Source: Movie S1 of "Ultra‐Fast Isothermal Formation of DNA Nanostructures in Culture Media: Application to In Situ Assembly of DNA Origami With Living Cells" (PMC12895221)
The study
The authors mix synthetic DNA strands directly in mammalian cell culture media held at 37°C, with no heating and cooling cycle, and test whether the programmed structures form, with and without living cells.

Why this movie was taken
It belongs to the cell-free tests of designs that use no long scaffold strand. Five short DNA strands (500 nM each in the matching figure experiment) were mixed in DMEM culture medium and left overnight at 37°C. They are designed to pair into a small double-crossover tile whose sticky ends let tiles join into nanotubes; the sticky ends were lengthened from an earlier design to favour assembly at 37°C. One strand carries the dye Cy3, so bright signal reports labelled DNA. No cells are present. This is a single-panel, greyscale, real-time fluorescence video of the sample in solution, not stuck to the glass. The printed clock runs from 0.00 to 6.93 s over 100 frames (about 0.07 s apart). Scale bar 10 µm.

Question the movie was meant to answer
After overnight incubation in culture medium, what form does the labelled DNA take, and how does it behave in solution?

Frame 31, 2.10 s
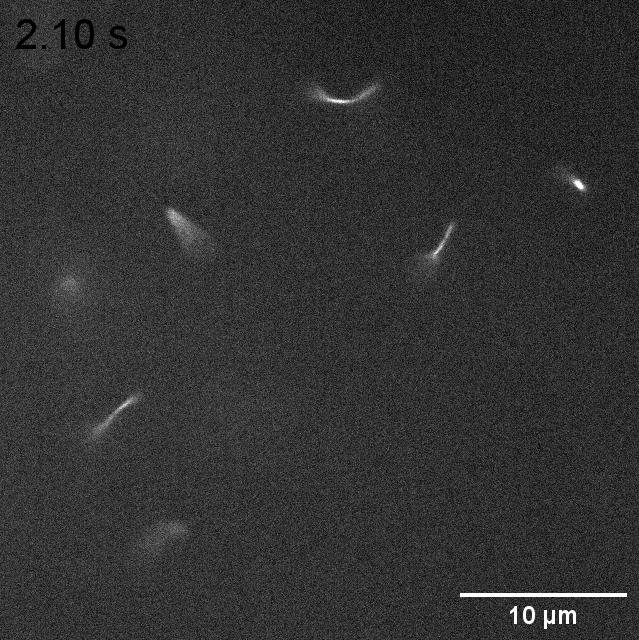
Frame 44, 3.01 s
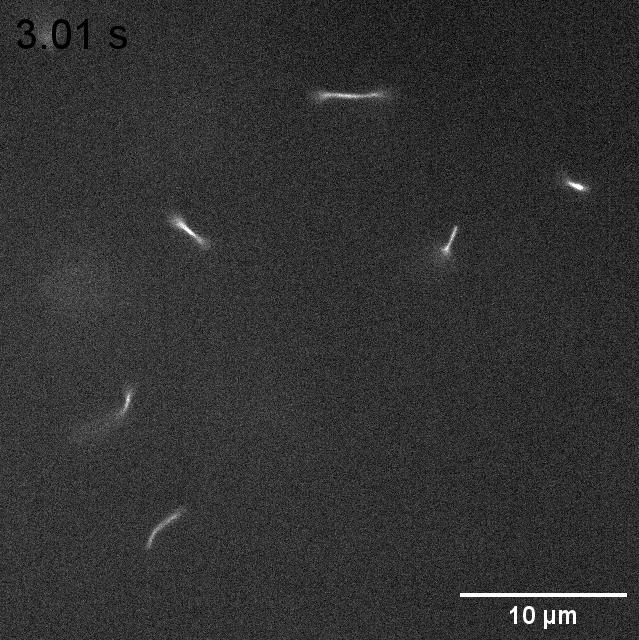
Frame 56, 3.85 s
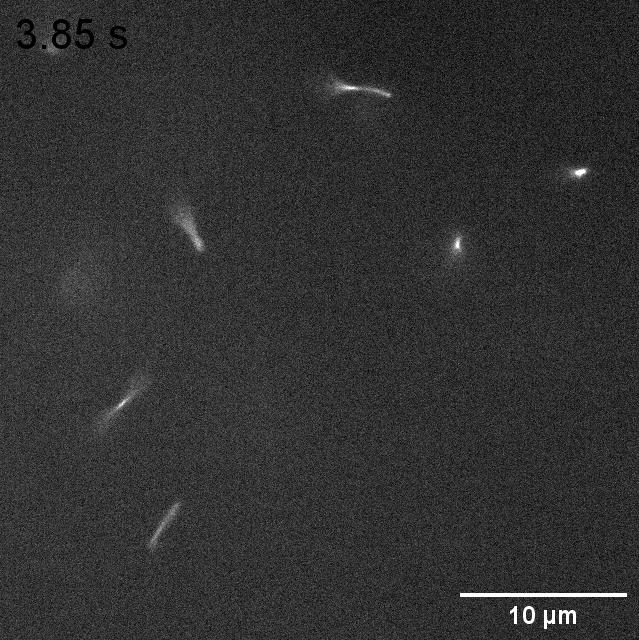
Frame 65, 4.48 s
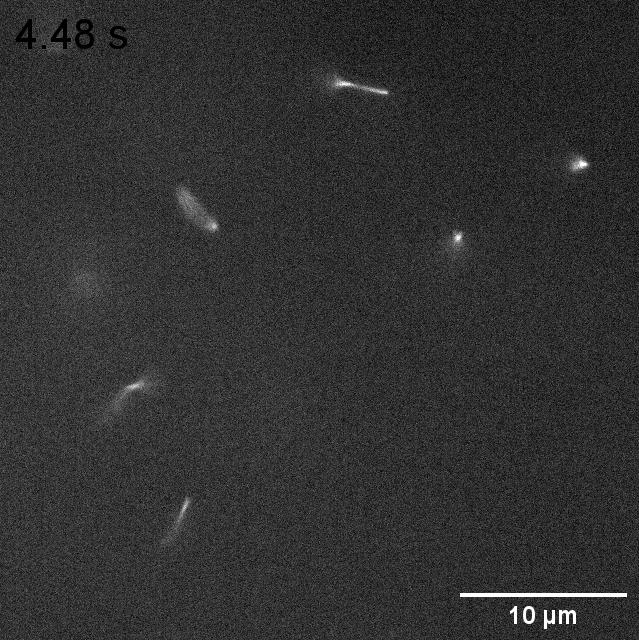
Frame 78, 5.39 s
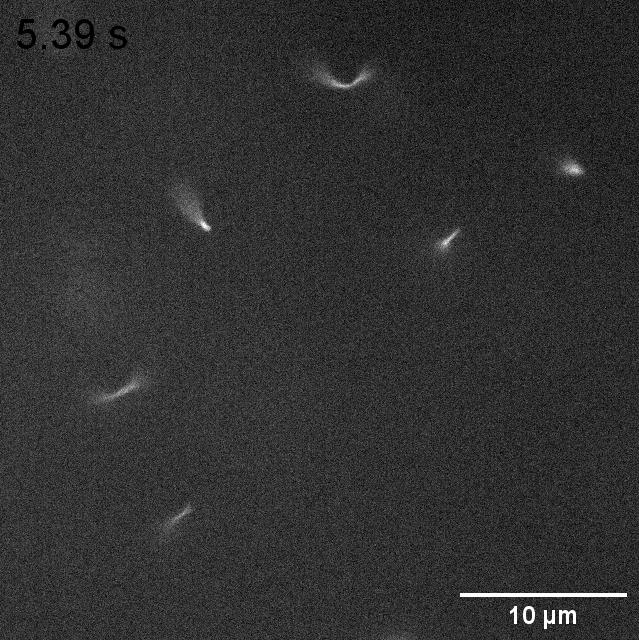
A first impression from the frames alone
The U and opposite arch alternate at similar intervals: a permanently curved tube rolling about its axis is a live alternative to repeated thermal bends. Frames: the tube is a U near 2.0-2.3 s, nearly straight at 3.0 s, bowed the opposite way near 3.4-3.9 s, straight near 4.5 s, a U again near 5.1-5.4 s, sharp only at mid-length near 6.3-6.5 s, and an opposite arch by 6.7-6.9 s. Each reversal takes about 1.4-1.7 s by eye, and the two U shapes have similar depth. Its nearly straight views at 3.0 and 6.5 s have a sharp middle and two hazy ends, which an arc seen edge-on would also give. Established: a free bend of a 5 µm tube with a persistence length near 20 µm should relax in water in a few hundredths of a second, yet each U lasts at least about 0.3 s. Inference: the tube may carry built-in curvature, from a lattice defect, twist mismatch or seam, and roll slowly. Against this, the straight views near 4.3-4.7 s are hazy at one end only, and about two cycles are too few to claim a rhythm. Slow thermal bending under raised drag remains possible.

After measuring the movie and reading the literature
A swaying DNA tube: most likely thermal bending
A 5-micrometre DNA tube bows one way and then the other over several seconds, and its curvature changes too much for a fixed curved shape simply rolling over, so ordinary thermal bending is the likeliest cause.

Tests that cannot be run come first: no second movie exists, and nothing shows this tube's unloaded shape or true depth.

The top tube sways. Its in-plane curve goes U, nearly straight, arch, straight, U, arch, crossing zero at 0.7, 3.1, 4.6 and 6.5 s. Three unequal intervals are no rhythm, although so deep an alternation is uncommon in random simulations (1-3%). The second U is 1.7 times more curved than the first, not similar. The straight-looking stretch at 4.1-4.7 s fits best as a bend in depth.

A permanently curved tube rolling over predicts constant 3D curvature. In this one tube it was not constant: relative spread 0.47, against 0.10-0.19 for artificial rigid arcs passed through the same fit. On 16 sampled frames the spread was 0.52-0.53 at four of four other length and blur settings, with the second U 2.7-2.8 times more curved than the arches. No single curvature tried fits: some frames accept 0.25 or 0.35 per µm, but the second U needs about 0.6. The rigid version is rejected for this tube, under an arc model. A mixture, with built-in curvature up to about twice the thermal bending, is not.

Timing does not decide the matter. The first reader thought bends should vanish in hundredths of a second. That assumed 20 µm stiffness and water drag. The tubes diffuse four to five times more slowly than expected, and 4-5 µm is published for this tube family, giving about 0.5 s, near the observed decay. But a rolling arc would take about 1.0 s under the same drag, also plausible. Stiffness here is poorly known: 5.4 µm for the top tube (2.9-12.9), 11.7 for the lower-left and 6.5 for the bottom one. If the top tube is as stiff as the lower-left, its second U is an unusually large bend.

Two of two other usable tubes also reverse curvature. The bottom tube goes from one sense through a faint S to the other within 0.2 s (frames 58-61). The S does not fit a flat rigid arc; a rigid non-planar shape was not tested.

The paper calls the filaments freely fluctuating and does not quantify them in passages read. Its adsorbed tubes have mixed shapes, and one cryo-EM tube is bowed. Imaging was in magnesium buffer.

Seen: reversals, changing fitted curvature, slow diffusion. Inferred: thermal cause (82%), stiffness. Untested: source of the drag. Nothing new beyond a semiflexible tube bending.

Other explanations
1. Rigid, fixed-curvature arc rolling (the finding's pure form), about 3%. FOR: sign reversals; a roll time of about 1.0 s at measured drag fits the slowness; the bend direction turns from depth to in-plane over frames 59-78. AGAINST: curvature differs 2.7-fold between arch and second U.

2. Modest built-in curvature plus thermal bending, about 12%. Measured variation (>=0.47) is reached in 56% of simulations at static/thermal = 1, 15% at 2, 0.9% at 3 and 0% at 4; taking the better-focused window's 0.41, 86%, 39%, 4% and 0.2%. So static curvature up to about twice thermal is not excluded. FOR: the bottom tube's curvature is 77% one-signed. AGAINST: lower-left averages -0.01 with 17 sign changes, though a rolling bend would average out too.

3. Flow or stage drift, about 2%. Common drift about 0.44 µm/s exists, but pair correlation of displacements is 0-0.1. A slow shear was not tested.

4. Focus artefact, about 1%. Reversals are plain in sharp frames; defocus only hides bends in depth.

5. Wrong printed clock: indistinguishable from higher drag and neutral between bending and rolling.

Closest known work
PMC8196065 (opened, passage read) is nearest: states persistence length 4-5 µm for non-encapsulated DNA nanotubes, of the tile family used here (family match inferred from the shared designer group). Same: flexible micrometre tubes. Differs: no free-bending time course in the passage.

PMC12120994 (opened, passages): five-strand tile tubes filmed in bulk; growth, with no bending analysis in passages read.

PMC8879693 (opened, passages): tracked transverse fluctuations of n-helix tubes, 3-13 µm persistence length, in actin networks.

PMC8233940 (opened, passages): uses 27 µm for other DNA nanotubes.

PMC9134502 (opened, passages): up to about 27 µm, but for crowder-bundled filaments.

Searches for curved or rolling DNA nanotubes found none in open papers. Left as new: only a curvature-against-time record of one tube, no new phenomenon.

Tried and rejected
My first argument that rolling is also too fast (about 0.1 s in water) was wrong: the calculation gives 0.23 s in water and 1.0 s at measured drag, so I withdrew it. The bottom-tube flip does not alone prove bending: its roll time is about 0.12 s at this drag and curvature 0.35. A single stiffness near 5 µm for all tubes is not supported. Far-left tube tracking jumped and was dropped. A parallel fit crashed and was rerun. Mid-tube fits not used as evidence (mid-left lag-1 autocorrelation 0.10; mid-right 45 of 100 usable frames). Depth sign flips by construction, so handed rolling was not read from it.

